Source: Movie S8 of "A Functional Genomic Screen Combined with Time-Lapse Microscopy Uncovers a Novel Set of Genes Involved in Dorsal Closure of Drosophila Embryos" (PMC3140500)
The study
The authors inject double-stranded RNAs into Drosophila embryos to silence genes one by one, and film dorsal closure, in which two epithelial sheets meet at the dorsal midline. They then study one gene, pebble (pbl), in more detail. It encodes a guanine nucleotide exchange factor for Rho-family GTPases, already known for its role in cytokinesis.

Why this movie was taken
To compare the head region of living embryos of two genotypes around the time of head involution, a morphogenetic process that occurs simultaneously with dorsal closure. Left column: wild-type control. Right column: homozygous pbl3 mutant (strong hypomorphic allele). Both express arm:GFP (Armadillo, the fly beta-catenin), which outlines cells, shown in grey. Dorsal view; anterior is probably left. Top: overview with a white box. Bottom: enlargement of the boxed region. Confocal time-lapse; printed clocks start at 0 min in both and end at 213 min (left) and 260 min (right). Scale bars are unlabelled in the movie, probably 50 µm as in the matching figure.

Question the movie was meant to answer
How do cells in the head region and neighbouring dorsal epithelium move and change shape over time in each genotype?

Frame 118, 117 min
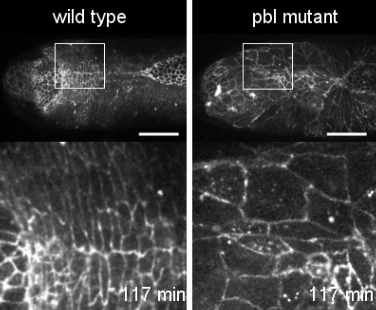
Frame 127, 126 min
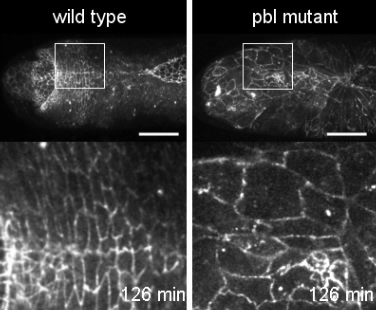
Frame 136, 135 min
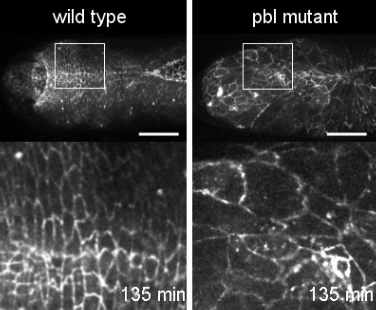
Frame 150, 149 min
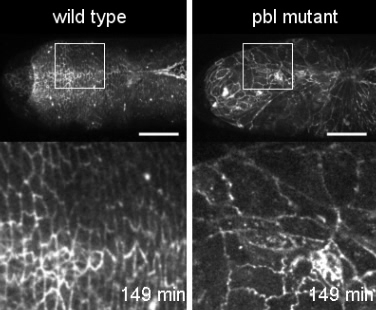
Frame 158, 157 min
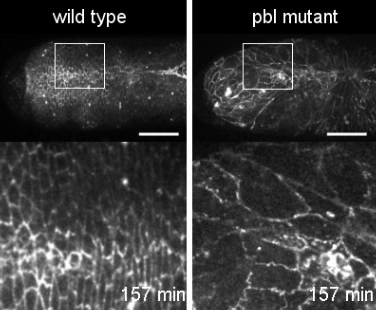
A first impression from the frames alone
Two separate foci of Armadillo-rich cell compaction, with the medial one loosening as the lateral one forms. Frames: medial ring-shaped cells crowd into a dense knot by 135-149 min, which opens into rings and outlines by 179-194. A second, lateral-front cluster brightens from about 200 min and compacts into tiny rings by 230-260. Established knowledge: apical constriction concentrates junctional Armadillo and often precedes folding or internalisation. Inference: the mutant may still run local constriction programmes that stay isolated instead of joining into a fold, so Pebble may not be needed for constriction itself. Passive crowding or cell extrusion could look the same.

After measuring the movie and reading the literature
Bright cell clusters in a mutant fly head
In one fly embryo with reduced Pebble function, two patches of brightly outlined head cells form, but the first mostly slides out of the enlarged view as the head tissue shifts backwards, and the paper already says that these head cells contract in an uncoordinated way.

The deciding tests, apical myosin, cell depth, recoil after ablation and more embryos, cannot be run on this movie. The question of active constriction therefore stays open.

In wild-type embryos the dorsal epidermis moves forward over the head while the head turns inwards. In the pbl mutant this fails. The first reader saw two patches of compact, Armadillo-rich cells and proposed that the medial one loosens as the lateral one forms.

Both patches are present in the one mutant head filmed. The medial signal rises from 64-75 grey levels above background at frames 90-114 to 116-121 at 150-168, with small rings crowding together. The lateral one compacts mainly at frames 222-246.

The loosening is weak. The medial signal dips to 85-93 at 174-186, then partly recovers to 102 at 198 before the knot leaves the box. My earlier value of 130-133 came from reflected pixels at the panel edge and is withdrawn. The knot drifts backwards from x=278 to 302, as do 3 of 3 other landmarks tracked without loss. Its late dimming is shared by a nearby blob, while the nose blob is steady. Against my reading, the dip begins just as the lateral edge first appears at 174-180, and separate rings are visible in the overview by 245-261. A link is therefore unlikely but not excluded.

The number two comes from the box: 4-10 bright sites are detected in the mutant overview in 23 of 23 sampled frames. Wild type also reaches 3-7 after frame 90, so this count does not mark the mutant.

The lateral cluster roughly doubles in signal per pixel between frames 210 and 252, and so do its surroundings, while a control region is flat. The inside/around ratio, 2.1-3.2 before frame 234 and 2.9-3.8 after, allows some local concentration as well as stacking, folding or incoming tissue. A count of dark cell centres in the knot gave no trend and could not decide on cell area.

Movie S6 shows star-shaped foci at the closing edge of 1 mutant and not in 1 wild type, in another tissue.

The paper already states that mutant acron cells reduce their apical surface in an uncoordinated manner, and Figure 11E includes the medial crowd. Only the timing and the late lateral cluster are additional. Uncoordinated constriction with continued invagination is known in salivary glands. That Pebble is dispensable for constriction is untested here, particularly as pbl3 is a hypomorph.

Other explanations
Main-cause probabilities, adding to 100% with the best explanation.

1) Isolated active apical-constriction programmes, 15%. For: crowding rings; the lateral inside/around ratio is higher after 234; the paper reports apical reduction. Against: no myosin, depth or area data; the rise in ratio is modest and not steady.

2) Edge-on viewing, fold or focus change, 20% (stronger for the lateral cluster). For: it arises near the head outline, where signal falls to about 15-21 grey within roughly 7 µm outward, and its surroundings double in brightness. Against: control region flat; the cluster stays compact after dim tissue appears outside it (frames 234-258).

3) Extrusion, dying cells or gathering at a torn edge, 7%. For: the paper reports occasional extrusion in wild type and ripping in mutants. Against: ring outlines persist (medial to about 202; lateral 238-261); the asterisked rip lies on the other side.

4) Loosening of one focus linked to formation of the other, 3%. For: the medial dip (174-186) coincides with the first lateral edge, and the knot's late dimming overlaps lateral compaction. Against: partial medial recovery at 198; late dimming shared by a nearby blob; the main lateral compaction is 222-246.

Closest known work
Nearest: PMC3140500 (source paper, opened): same embryo and movie, uncoordinated apical reduction of acron cells with failed involution. Left as new: only the positions and timing of two clusters, in 1 embryo.

PMC5338918 (opened, passages): salivary gland; fog mutants have dispersed, uncoordinated apical constriction and still internalise. Same general separation of constriction, coordination and invagination; different gene and tissue, with myosin and area measured.

PMC9553006 and PMC4978892 (abstract openings only): septate-junction mutants with head involution and dorsal closure defects; no such clusters seen in what I read.

Eight searches were run; none returned another live study of pbl head cells. Absence from these searches is not proof of absence.

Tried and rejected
1) Edge-reflected medial windows (frames 192-204) replaced by windows wholly inside the panel; my earlier statement that the knot regained its maximum is withdrawn. 
2) First overview trace, contaminated by the printed box line, repeated with the line masked. 
3) Earlier 'constant inner fraction' for the lateral cluster narrowed: inside/around ratio varies 2.1-3.8 and is higher after 234. 
4) Dark-centre count as an area proxy: 0-6, no trend; it finds only 2-3 in an equal wild-type window with visible cells, so it cannot decide. 
5) Blob count in wild type: 0-2 to frame 60, 3-7 at 90-210, so counts alone do not separate genotypes later. 
6) Splices, bleaching and gain changes not found.

